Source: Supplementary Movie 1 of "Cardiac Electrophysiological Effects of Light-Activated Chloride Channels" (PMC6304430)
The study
The authors express GtACR1, a chloride channel opened by green light, in heart muscle cells and test what switching it on does to them, using isolated rabbit cells, isolated zebrafish hearts and living zebrafish.

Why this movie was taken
It is the test in a whole living animal. An intact zebrafish larva, 21 days post fertilization (printed as "21 dpf Zebrafish Larva"), carries cmlc2:GtACR1-eGFP, expressed in heart muscle cells after injection at the one-cell stage; in this study expression was patchy. Single panel, colour view on an upright microscope with a 20X water-immersion objective, room temperature. Sustained green light (531/22 nm, 1.7 mW/mm², spot 0.05 mm²) is applied to the entire ventricle. eGFP only tags the channel; no activity sensor is described, so what can be followed is tissue movement. The ventricle is not outlined in the frames. No clock, scale bar or frame interval is given, and the moments of light on and off are not stated.

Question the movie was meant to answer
Does illuminating the whole ventricle change its beating in an intact larva, and if so how?

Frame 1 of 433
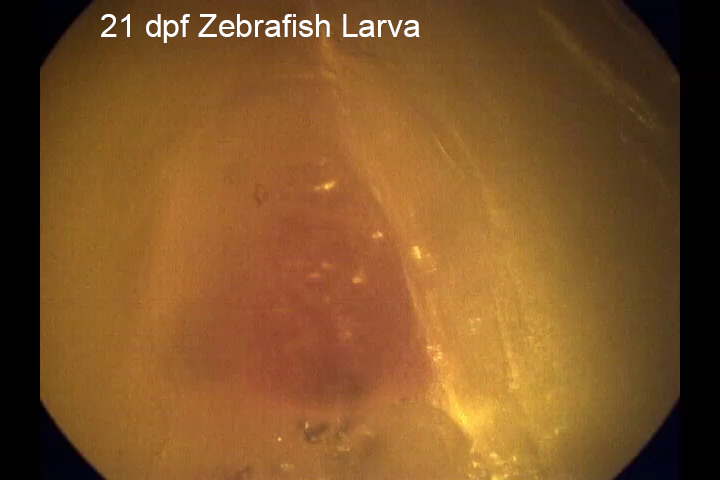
The heart of this living larva sits beneath thin, translucent ventral tissue, and the dark triangular area most likely marks the blood-filled cardiac region, with haemoglobin absorption providing the contrast. A paler oblique border flanks it and probably belongs to the overlying body wall. Chamber borders are not resolved, so I cannot separate ventricle from atrium with confidence.

In a zebrafish heart, pacemaker cells at the venous inflow start each beat. Excitation crosses the atrium, slows at the atrioventricular canal, then spreads through gap junctions across the ventricle, where calcium entry and release drive contraction. Blood leaves through the bulbus arteriosus toward the gills.

GtACR1 gives light access to that electrical step. In heart muscle, chloride's equilibrium potential usually lies positive to the resting potential, so open channels should depolarize resting cells yet pull the action-potential plateau down. Sustained opening could hold cells near that intermediate voltage, inactivating sodium channels and preventing new action potentials. Patchy expression makes the whole-heart outcome uncertain, since unmodified cells are coupled to expressing ones.

For now, the region is well filled with blood, but one frame cannot show whether the ventricle is beating or which phase it is in. The eGFP tag reports neither voltage nor channel opening, and the light status is unstated, so this is only a positional reference for later wall movement.

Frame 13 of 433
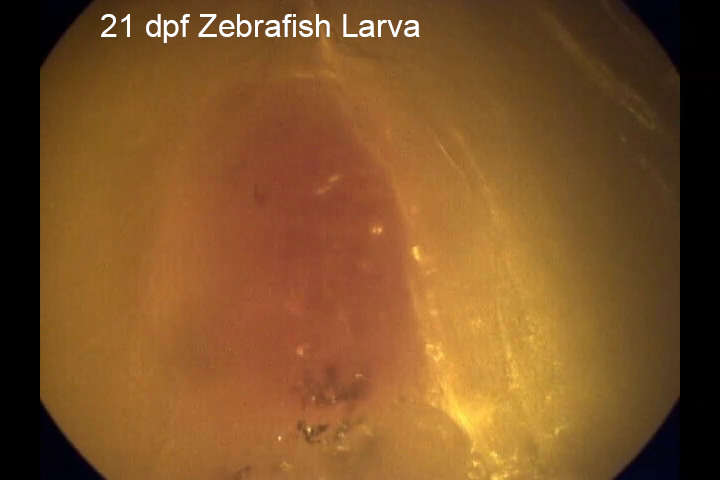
The heart is moving blood, so part of a cardiac cycle is now visible. The first five frames repeat one image, so they cannot show a quiet phase. From frame 6 blood extends toward the narrow end. At frames 9 to 11 blood leaves the broad-end corner beside the body wall, and the whole blood-filled body becomes darker and rounder. Only at 12 to 13 does the centre of the broad end begin to pale, baring its pigment patch, while the tip stands as a full, rounded dome. The overlying body wall moves little, so chambers are filling and shifting beneath it.

This order fits a relaxed ventricle filling passively, an atrium at the corner topping it up, and then the start of ventricular contraction. Without resolved valves or a known head-tail direction, the chamber names remain provisional.

The first note's "well filled" applied only to the broad end; the narrow end then held little visible blood. One transfer gives no rhythm, and no change in lighting is evident, so this cannot yet be tied to GtACR1.

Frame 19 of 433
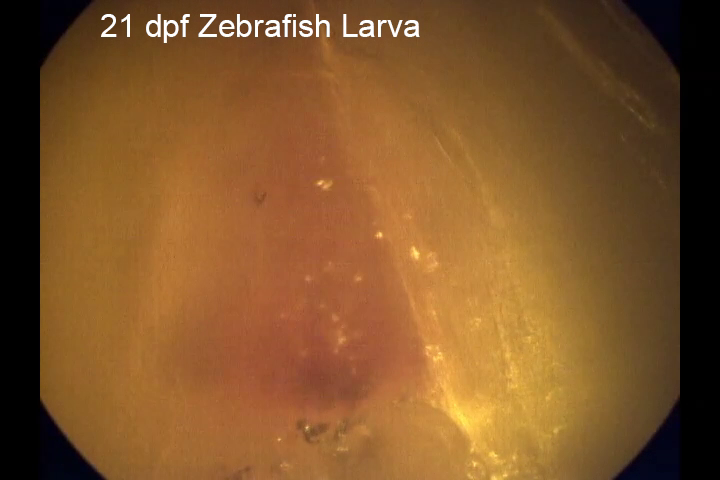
The heart has now reversed the earlier shift of blood, so the narrow end empties and the broad end refills. From frame 13 to 17 the rounded dome at the tip pales gradually and its edge dissolves. Only at frames 18 and 19 does the broad end darken, abruptly, with blood obscuring the pigment patch above the lower one. The overlying body wall hardly moves, so blood is shifting within the heart.

Because the tip drains before the broad end refills, blood is probably leaving through an outflow rather than just flowing back. One reading is a ventricle at the broad end ejecting into an elastic bulbus arteriosus, whose recoil drains it slowly before the ventricle refills. Alternatively, the narrow end is ventricle and the broad end is atrium, filling as the ventricle empties. My earlier preference for ventricular filling at the tip is therefore less secure.

The distribution again resembles the opening state, suggesting a nearly complete beat. No light change is apparent, so this gives no evidence of a GtACR1 effect.

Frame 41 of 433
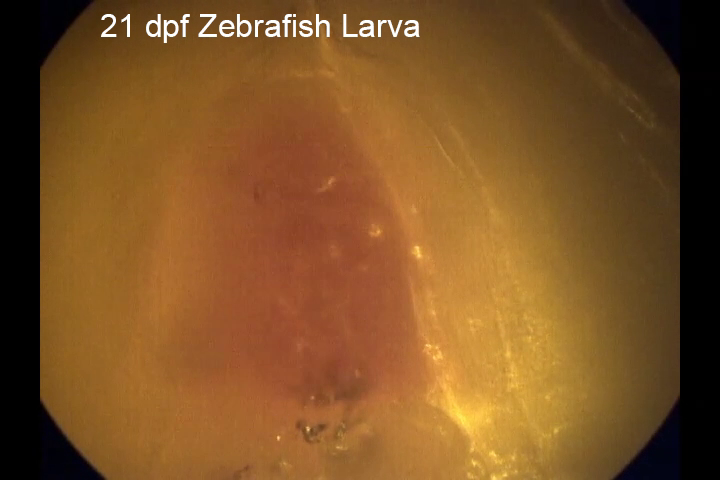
The heart is beating repeatedly, and its parts empty in a consistent order. Blood spreads from the broad end toward the tip between frames 19 and 26, and within this filling the corner beside the body wall clears at 24 to 25. The centre of the broad end pales from 27 and exposes its pigment by 29 to 31, the tissue beyond the tip darkens at 30 to 33, and the tip then drains by about 35. By frame 38 the corner clears again, and by 41 blood reaches the domed tip with the pigment beginning to reappear.

Successive corner clearings are about 14 frames apart, which sets the beat.

Because the corner empties first and the broad centre pales only afterwards, the corner is probably atrium, and the ventricle probably spans the broad centre to the tip. Brief darkening beyond the tip would then be blood entering the bulbus or ventral aorta, so the ventricle-to-bulbus reading of the tip now looks less likely, though overlapping chambers keep this provisional.

Continued alternation implies that each atrial impulse still reaches the ventricle. No lighting change or arrest is evident, so this probably serves as a beating baseline.

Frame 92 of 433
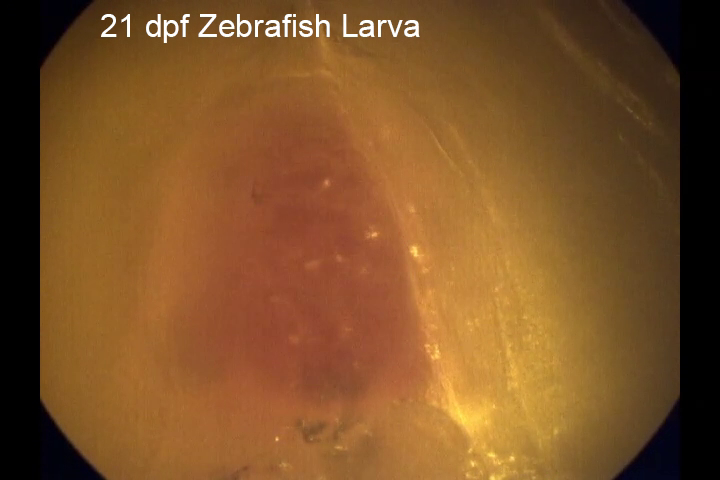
The heart keeps beating, but it skips one beat before any light is announced. An ejection at frames 42 to 47 leaves the tip pale at 49. The ventricle then refills slowly through 63, and the atrial corner, due near 52, does not clear. It finally empties at 64 to 65, about 27 frames after the previous clearing and almost twice the usual interval. The ventricle answers at once, its tip draining by 75 as blood darkens the tissue beyond it. Another atrial emptying follows at 79, ejection begins near 82, with the dome dense and the broad-end pigment bare at 83, and by 92 the heart is refilling.

Since neither chamber contracts during the pause, the missing impulse was probably a pacemaker or sinoatrial failure rather than atrioventricular block. The chamber order of the earlier beats holds, so ventricular action potentials still trigger calcium release whenever the atrium fires.

This larva's baseline is therefore not perfectly regular, and a single missed beat after light-on would not by itself implicate GtACR1. Illumination looks unchanged, so this probably remains baseline.

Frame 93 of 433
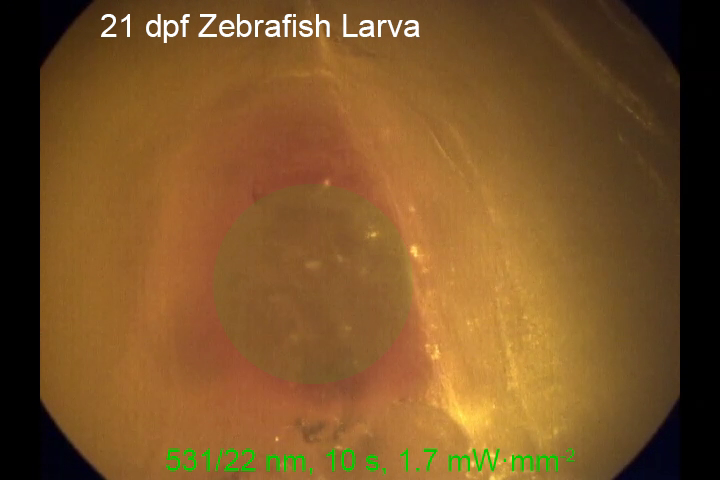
The experiment now enters its test phase: the drawn disc and caption announce 10 s of green light, so GtACR1 in expressing heart muscle should open, reaching peak current in about 50 ms in rat heart cells (PMC8448166). The heart is still in nearly the same blood-filled phase as at frame 92, with blood reaching toward the tip. The colour inside the disc is an annotation and says nothing about blood loss or channel activity.

The disc lies over the central blood-filled body, leaving most of the atrial corner and the domed tip outside. If it marks the whole ventricle, that supports ventricle in the middle and broad centre, but leaves open whether the tip is ventricle or bulbus arteriosus.

Chloride current probably starts pulling ventricular cells toward an intermediate voltage. Whether that blocks excitation depends on how many coupled cells express the channel. The atrium last emptied at frame 79, so at the usual 14-frame interval its next contraction is due about now. One frame cannot show arrest; a missing atrial emptying or ejection would be the first sign.

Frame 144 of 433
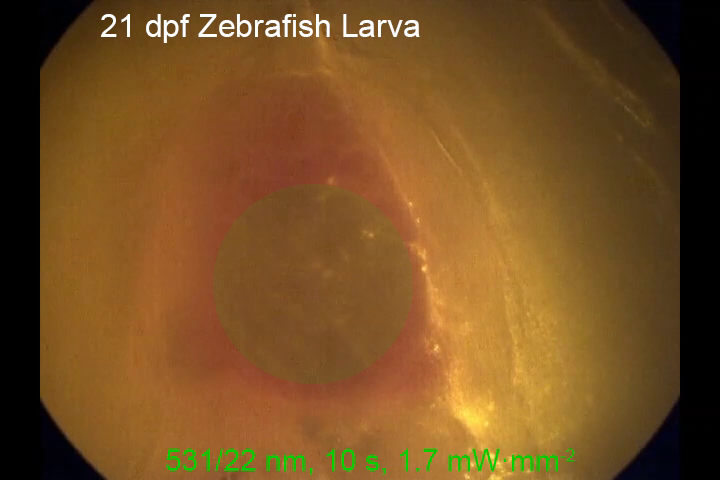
The ventricle has stopped ejecting during the light, and at first the atrium is silent too. The atrial beat due near frame 93 does not come, and for over three baseline cycles no chamber visibly empties. Blood accumulates: the tip darkens, the pigment beside the broad end fades, and the flanking body wall is pushed steadily outward, as expected when a relaxed heart distends.

At frames 137 to 139 the atrium contracts. The broad-end corner clears to a rounded edge while the broad centre and tip darken. No ejection follows: the tip stays full and the tissue beyond it does not darken. This is 58 frames after the last atrial emptying, so the pacemaker or atrium was suppressed for a while, and the returning impulse either failed to reach the ventricle or failed to excite it.

Sustained GtACR1 current probably holds ventricular cells near an intermediate voltage, leaving sodium channels inactivated; coupling could extend this to unmodified cells. The early atrial silence suggests that light also reached atrial or pacemaker cells, or acted through a reflex. It exceeds the single 27-frame pause before light, so a chance skipped beat is a weaker explanation. Recovery after light-off would strengthen the causal link.

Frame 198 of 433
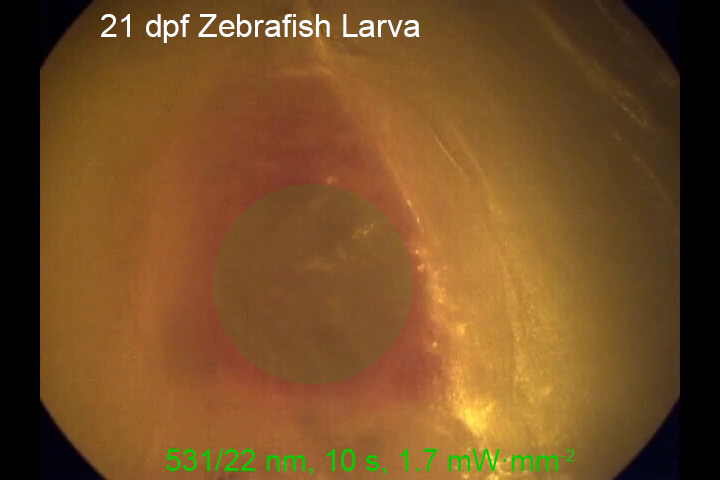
The ventricle remains in relaxed arrest while the atrium keeps beating slowly. At frames 174 to 176 the broad-end corner empties sharply to the same rounded edge as at 137, 37 frames later, and the broad centre darkens as it receives blood. The tip never drains and the tissue beyond it never darkens, so this second atrial contraction also fails to produce an ejection. By about 180 the corner is refilling, and blood again veils the pigment.

The heart is therefore not wholly silent. Atrial excitation and contraction persist at a slow rate, and the failure lies between atrium and ventricle or in the ventricular muscle itself. That fits GtACR1 current holding expressing ventricular cells, and their coupled neighbours, too depolarized for sodium channels to recover. In younger zebrafish embryos, a different light-gated inhibitor produced atrioventricular block when light fell on the atrioventricular canal (PMC8733579), so block at the canal is equally possible here.

Blood content changes little otherwise, suggesting that filling approaches a plateau. Reflex vagal slowing could add to the long atrial interval, and no non-expressing control is shown.

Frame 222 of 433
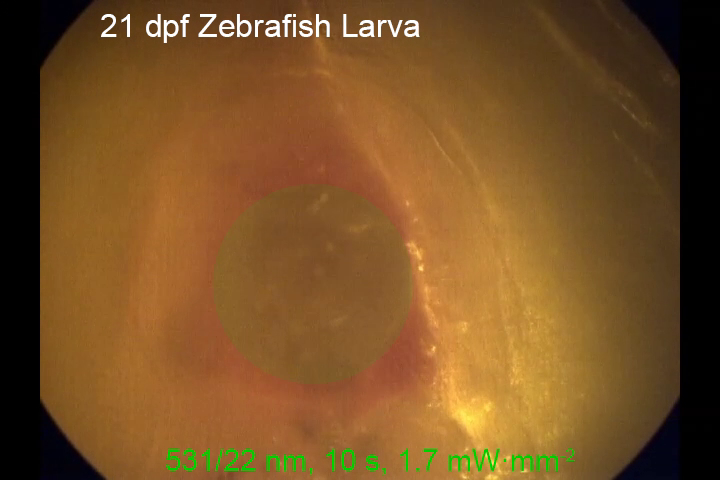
The ventricle breaks its arrest with a coordinated contraction while the light annotation is still on. The atrial corner empties at frames 212 to 214, again about 38 frames after its previous emptying. This time the broad centre starts to pale near 216, tissue under the disc shifts, the tip drains from about 219, and the tissue beyond it darkens by 221 as the atrial corner refills. The body wall, pushed outward during the pause, moves back inward.

This order is atrium, then ventricle, then outflow, so one impulse has crossed to the ventricle after at least two atrial contractions that did not. The last clear ventricular ejection began about 135 frames ago.

The block was therefore not absolute. In rat heart cells GtACR1 current falls from peak to plateau with a half-time near 0.33 s (PMC8448166), so at ordinary video rates fast desensitization should have settled well before now. Slower current decline, recovery of weakly expressing cells, or stretch of the filled ventricle could let the impulse through. One beat does not show restored rhythm.

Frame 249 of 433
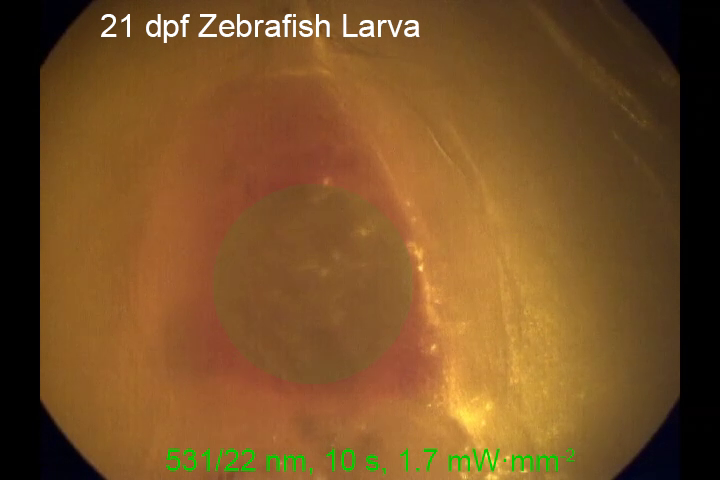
The heart finishes its contraction, relaxes and refills, then waits again under the light. The tip continues to empty until about frame 225 and then refills abruptly by 227 to 228, with the tissue beyond it clearing as blood drains onward. Reflective specks in the tissue beneath the disc then creep slowly toward the tip while blood deepens there.

This looks like wall recoil with fast early filling, followed by slow loading from venous return. At about frame 228 the broad-end corner pales slightly, far less than in the earlier atrial beats, and darkens again. It may be a weak extra atrial contraction, or blood drawn into the relaxing ventricle.

Nearly two baseline cycles pass with no second ejection, so ventricular excitability is not restored to its former rate. GtACR1 current has likely again held enough coupled cells inexcitable. The last full atrial emptying was at 212, so if the atrium keeps its interval of about 37 frames, its next one is due near the end of this span.

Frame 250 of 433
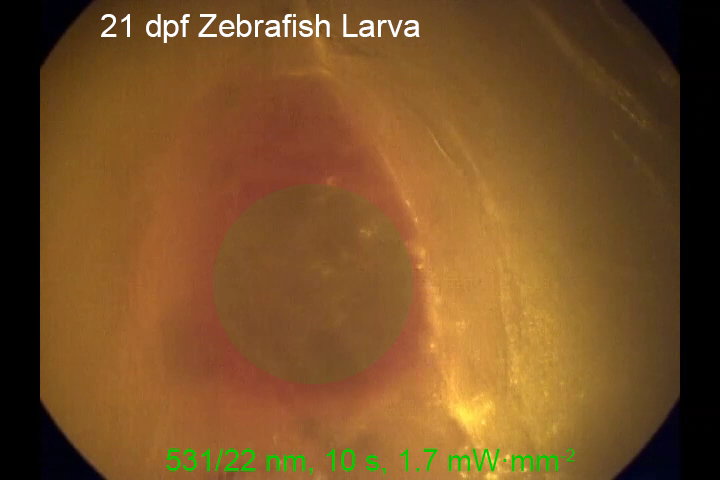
The atrium contracts again with the light annotation still on. In a single frame step, blood leaves the broad-end corner beside the body wall, which clears to the same rounded edge seen in the earlier atrial beats, while the tip darkens. The reflective specks under the disc barely shift and the tip has not drained, so this is atrial contraction topping up a relaxed ventricle, with no ventricular ejection yet visible.

The full emptyings at about 137, 174, 212 and now 250 are 37 to 38 frames apart, against about 14 at baseline. Such regularity points to a slow but steady pacemaker or a fixed block at the atrial entrance, rather than random escapes. The cause could be stray light on expressing atrial or pacemaker cells, or vagal slowing.

Of the three previous atrial contractions, only the one at 212 was followed by ejection. Whether the ventricle follows this one will show whether conduction has recovered or remains intermittent.

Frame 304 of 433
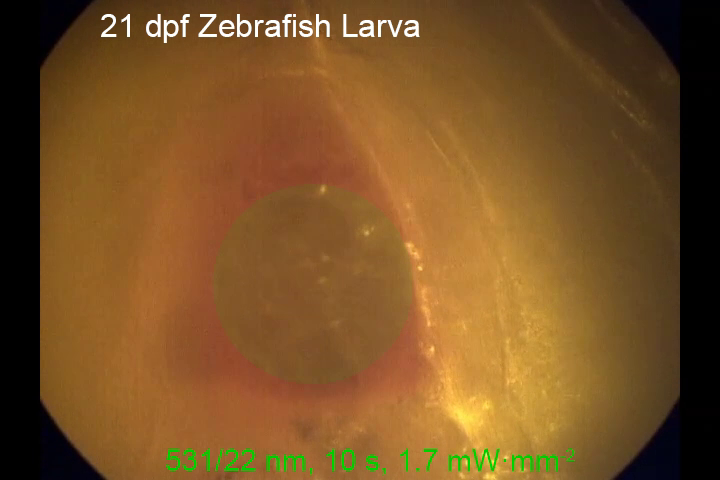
The atrium now beats steadily under the light, but the ventricle answers only every second full atrial contraction. After the atrial emptying at frame 250 the tip stays full, the tissue beyond it does not darken, and the body wall keeps moving outward, so no ejection followed. A faint partial clearing of the corner near 265 may be a weak extra atrial beat. At 287 to 289 the atrium empties fully again, 37 frames after 250. This time the ventricle ejects from about 291: the tip drains, the tissue beyond it darkens by 295, and the body wall moves inward. The tip is emptiest near 298 and blood is returning by 304, with another slight corner clearing at 302.

The two ventricular ejections under light are about 73 frames apart, twice the atrial interval. This is the mechanical pattern of 2:1 atrioventricular block on top of a slowed atrium.

Alternate failure suggests that ventricular or atrioventricular-canal cells need longer than one slow atrial interval to recover excitability while GtACR1 current holds them depolarized. Wall movement cannot say which tissue fails.

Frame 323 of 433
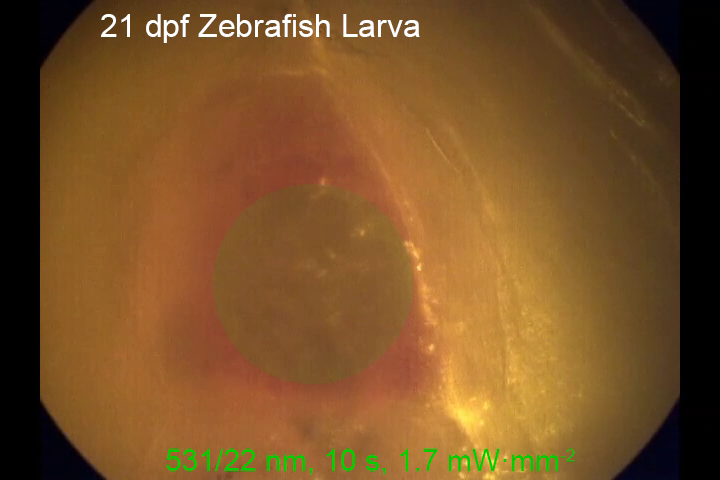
The heart spends this interval in a long diastole under the light, refilling after the ejection that emptied the tip near frame 298. The specks beneath the disc barely move at first and then creep toward the tip throughout. Blood deepens gradually at the tip, the tissue beyond it clears as blood drains onward, and the atrial corner slowly darkens without clearing, so neither chamber contracts.

These 19 frames exceed one baseline cycle, so an ordinary beat would have been visible. The slow rhythm therefore adds its extra time at rest rather than in a drawn-out contraction.

Both ends fill together, which suggests venous return is loading a relaxed heart while the next impulse is delayed. The still atrial corner places this part of the delay at or above the atrium, from stray light on expressing cells or vagal input, in addition to the failure of alternate impulses to excite the ventricle. If the 37 to 38 frame atrial spacing holds, another atrial contraction is nearly due; if 2:1 block holds too, it should not be followed by an ejection.

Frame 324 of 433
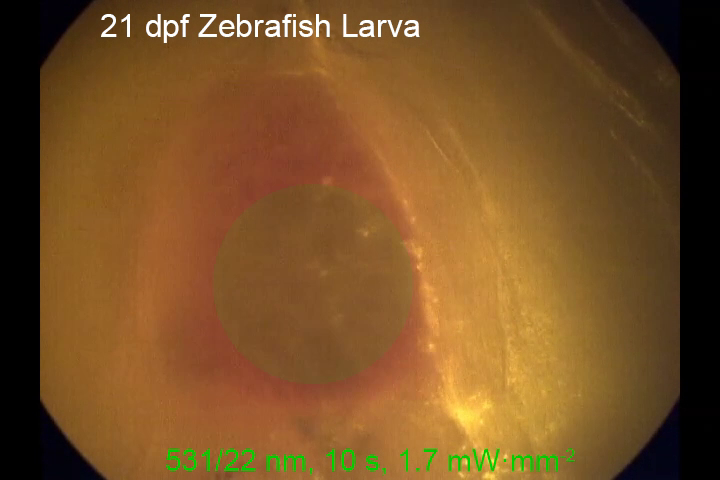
The atrium starts its next contraction under the light, when its slow rhythm predicted. In a single frame step, blood leaves the broad-end corner beside the body wall, which clears to the rounded edge seen at frames 212, 250 and 287, while the tip darkens and widens. The specks beneath the disc move only slightly and the tip has not drained, so the atrium is topping up a relaxed ventricle and no ejection is visible yet.

This clearing comes 37 frames after the one at 287, which itself came 37 after 250. That regularity favours a slowed pacemaker, or impulses blocked in a fixed pattern before the atrium, over random escape from GtACR1 suppression. A fixed 3:1 block of the 14-frame baseline rhythm would give about 42 frames and a 2:1 block about 28, so neither fits without some change in pacemaker rate as well.

The fast transfer after long filling suggests that atrial muscle still contracts briskly once excited. The contraction at 287 was followed by an ejection and the one at 250 was not, so alternation predicts that this impulse will fail to eject from the ventricle.

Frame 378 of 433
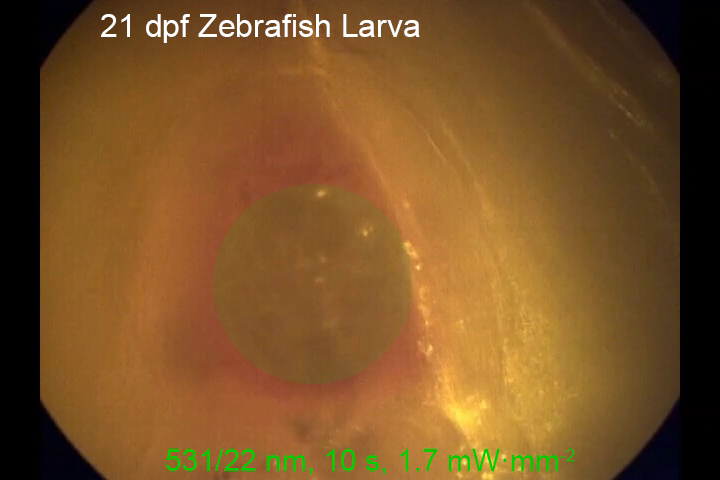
The ventricle misses one atrial contraction and then answers the next. After the atrial emptying at frame 324 the tip stays full and the tissue beyond it does not darken, so no ejection follows. A smaller clearing of the atrial corner at 338 to 340, with slight darkening of the broad centre and tip, is probably a weak extra atrial contraction, and it too fails to produce an ejection. The heart rests, blood-filled, until 362 to 364, when the atrium empties fully, 38 frames after 324. The ventricle contracts from about 367: the tip drains, the tissue beyond it darkens by 370 to 372, and the flanking body wall draws inward as the distended heart loses volume. The tip is emptiest near 374 and already refilling at 378.

The emptiest moments at 298 and 374 are 76 frames apart with no beat between, so 2:1 conduction continues and the ventricular rate is half the atrial one.

Ventricular cells can still fire and release calcium, but only after long intervals. That suggests slow recovery of excitability under GtACR1 current, in addition to restraint of the pacemaker or vagal slowing. Faster beating after light-off would favour a light-dependent cause.

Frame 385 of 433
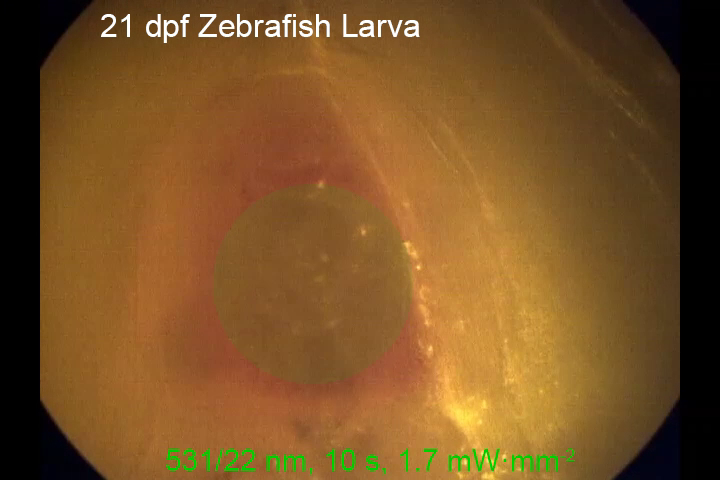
The ventricle is relaxed and waiting after its ejection, with the light annotation still on. Its rapid refilling is already over: blood content at the tip hardly changes, and the specks beneath the disc drift by no more than a trace. The tissue beyond the tip keeps clearing, as expected while a bulbus or ventral aorta passes its blood on toward the gills. The broad-end corner beside the body wall stays dark throughout, so the atrium is not contracting.

Relaxation probably followed calcium being pumped back into stores and exported from the muscle cells, after which wall recoil and venous pressure drew blood in. That phase took only about four frames after the tip was emptiest, short enough to fit within a baseline cycle. The extra time in the slow rhythm again lies in the pause after relaxation. The restraint therefore still seems to act on when an impulse arrives and whether it excites the ventricle, through GtACR1 current or vagal slowing, rather than on the muscle's ability to relax.

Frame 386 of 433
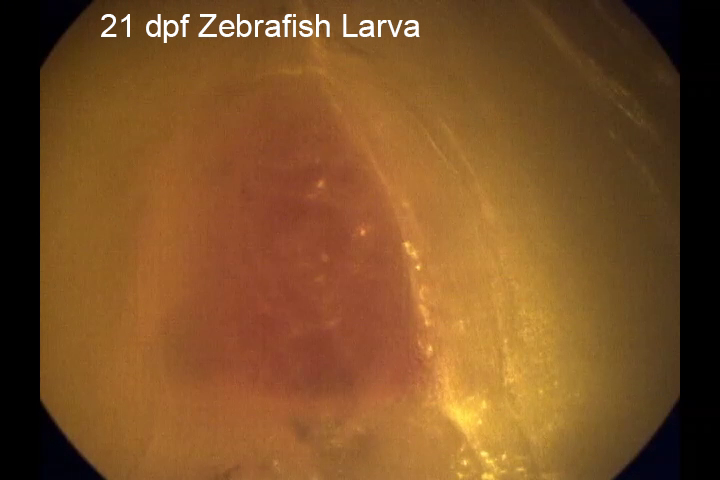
The illumination phase now appears to end, since the annotation disappears, and the heart is still relaxed and blood-filled. With the disc gone, the region it covered proves continuously rich in blood, and tissue specks there hold their places from frame 385. The broad-end corner and tip also keep their shapes, so no new beat has begun.

Without green light GtACR1 should close; in rat heart cells its current falls by half in about 75 ms (PMC8448166). Potassium current can then probably restore full resting potential, letting sodium channels recover.

If the annotation's 293 frames are the stated 10 s in real time, the baseline beat was about 125 per minute apart from one skipped beat. Under light the first atrial contraction came after about 1.5 s and the first ventricular ejection after about 4.2 s. The atrium then ran at about 47 per minute and the ventricle at about 23.

An unchanged slow rhythm would put the next full atrial emptying near frame 400, and alternation would leave it without an ejection. Earlier, conducted beats would indicate light-dependent restraint, though not whether it acted through GtACR1 or a vagal reflex.

